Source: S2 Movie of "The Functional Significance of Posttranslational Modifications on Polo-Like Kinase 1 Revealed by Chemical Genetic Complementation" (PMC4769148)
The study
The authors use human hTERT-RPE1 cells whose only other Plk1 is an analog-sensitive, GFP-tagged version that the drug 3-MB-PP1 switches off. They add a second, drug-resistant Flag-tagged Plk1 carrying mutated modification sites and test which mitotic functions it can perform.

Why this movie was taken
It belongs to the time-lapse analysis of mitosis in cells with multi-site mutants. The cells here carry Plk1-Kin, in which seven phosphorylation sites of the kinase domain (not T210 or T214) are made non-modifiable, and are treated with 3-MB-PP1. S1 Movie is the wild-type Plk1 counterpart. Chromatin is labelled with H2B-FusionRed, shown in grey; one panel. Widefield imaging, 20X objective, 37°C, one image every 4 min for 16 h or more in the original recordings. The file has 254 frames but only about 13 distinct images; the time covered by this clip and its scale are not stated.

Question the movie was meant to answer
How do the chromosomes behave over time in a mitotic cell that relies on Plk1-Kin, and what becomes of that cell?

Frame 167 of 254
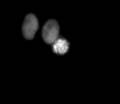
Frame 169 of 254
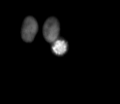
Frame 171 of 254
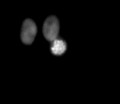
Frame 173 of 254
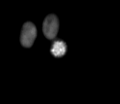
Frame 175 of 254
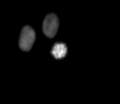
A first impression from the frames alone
A neighbour divides while the arrested cell stays blocked in the same medium. The notes record that this neighbour enters mitosis near 241 and separates its sisters at 253, while the first cell remains condensed. These frames are not on the sheets. The two cells share drug and medium, so a difference in functional Plk1 per cell is one inference. Loss of drug potency over many hours is another. The first cell's continued block does not exclude drug loss, because ruptured centromeres or prematurely parted sisters could not be realigned even if kinase activity returned. One field thus raises the possibility of an irreversible step after collapse.

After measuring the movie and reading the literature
Neighbour divides while first cell stays stuck
In one field of drug-treated cells, one cell stays stuck in division for about 15 hours while one neighbour enters division late and separates its chromosomes within about 50 minutes, a split of fates the authors already plotted for this cell line.

First, what could not be tested. Plk1 was not measured per cell, drug was neither refreshed nor removed, and there is one Plk1-Kin movie. The causes proposed by the first reader remain untested, and everything below on cause is inference.

The observation is real. Of two cells that enter mitosis in this field, one arrests and one reaches anaphase. The first breaks its nuclear envelope near frame 32, holds a tight plate to about 56, loses it by 72, and is still condensed at 254, about 888 min later. The second nucleus, followed from frame 147 to 252 without a jump, is in interphase until it condenses. It breaks its envelope near 241, has a plate by 244-245, and separates equal halves at 253. All frames are distinct. One measurement cuts against a simple story: the arrested mass measures as elongated in 78-103, 123-127 and 155-171. Those are frames where it touches a neighbour and the outline is merged, and the sheets show a round mass. It never realigns after 172.

Mixed fate is ordinary for this clone. In Fig 6A I count about 43 divided bars of about 75 I could resolve, the rest arrested or slipped. One of each in a field is unsurprising. Reduced activity of Plk1-Kin makes a threshold plausible. The neighbour's 48 min to anaphase against 24-28 min in the WT movie fits, but that is one cell each. A clone offers no obvious genetic reason for the difference, and the neighbour's anaphase looks clean.

Fading drug is less likely but not excluded. About 15 arrested bars of roughly 130-400 min are cells that entered late and had not divided at the end. However, recordings may differ in length, some of those cells might have divided later, and the chart gives no entry times for cells that divided.

An irreversible step after collapse cannot be judged. Nothing shows that kinase function returned to the arrested cell, so its persistence is explained by continued inhibition. Other work makes the step plausible: PLK1-inhibited RPE1 cells align and then collapse through centromere rupture, and arrest after cohesion fatigue can outlast the need for the drug. Scattered cells that persist beside cells that divide were reported in 2011.

The nearest paper is the source itself. What is left is the same-field pairing and its time order, from two cells. Washing out drug from collapsed and uncollapsed cells in one dish, with Plk1 measured per cell, would decide it. Interest is low.

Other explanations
1. Loss of 3-MB-PP1 potency. Not directly tested. For: the only dividing cell here enters mitosis about 960 min into the clip. Against: arrested bars in Fig 6A are cut at the end of filming, so about 15 dark-blue bars of roughly 130-400 min (my count) are cells that entered late and had not divided. Limits: recording lengths may differ; about 6 divided bars last 130-335 min, so some of the shortest arrested cells might have divided later; and the chart does not give entry time for divided cells, so a rise in success with time is not excluded. Clones fail to grow at 10 uM over eight days (medium changes not stated). Likelihood about 0.15.

2. Irreversible step after collapse. Compatible with any of the above. Plausible from literature, but 0 of 1 arrested cell here is shown to have regained kinase activity, so the movie gives it essentially no support. Continued inhibition alone explains the block.

3. Neighbour is a contaminant or has lost the defect. No evidence; about 0.05.

4. Swapped identity or spliced frames. Excluded by the track and the absence of duplicates.

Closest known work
Nearest: PMC4769148 (source, opened). Same mutant and drug, mixed fates plotted per cell. Left over: only that two fates occur in the same field, and the time order.

PMC6599003 (opened): RPE1 cells with PLK1 inhibited align (nearly 80%) then collapse, with centromere rupture; repeated with PLK1as and 3-MB-PP1. Same collapse, but full inhibition; no washout found in the passages searched.

PMC3149067 (opened): after Cdc20 RNAi half the cells scatter and the rest divide with mild delay (51 +/- 30 against 34 +/- 5 min), put down to partial knockdown. Same split of fates, different cause.

PMC3492190 (opened): proTAME gives short delay and exit, or cohesion fatigue and an arrest then independent of the drug. Closest precedent for the irreversible step; different target.

PMC4742190 (opened): non-genetic heterogeneity under a Plk1 inhibitor, and failed division after washout because most inhibitors reverse poorly. The heterogeneity is in mitotic entry.

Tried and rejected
Duplicates or splices: none. Identity swap: rejected by a track over frames 147-252. Gross missegregation in the neighbour: not seen, within clipped display. Realignment of the arrested cell: none after 172; before that, shape is confounded by overlap. Second Plk1-Kin movie: none. Published washout test after PLK1-dependent collapse: not found. Plk1 level per cell: not obtainable from an H2B-only clip.

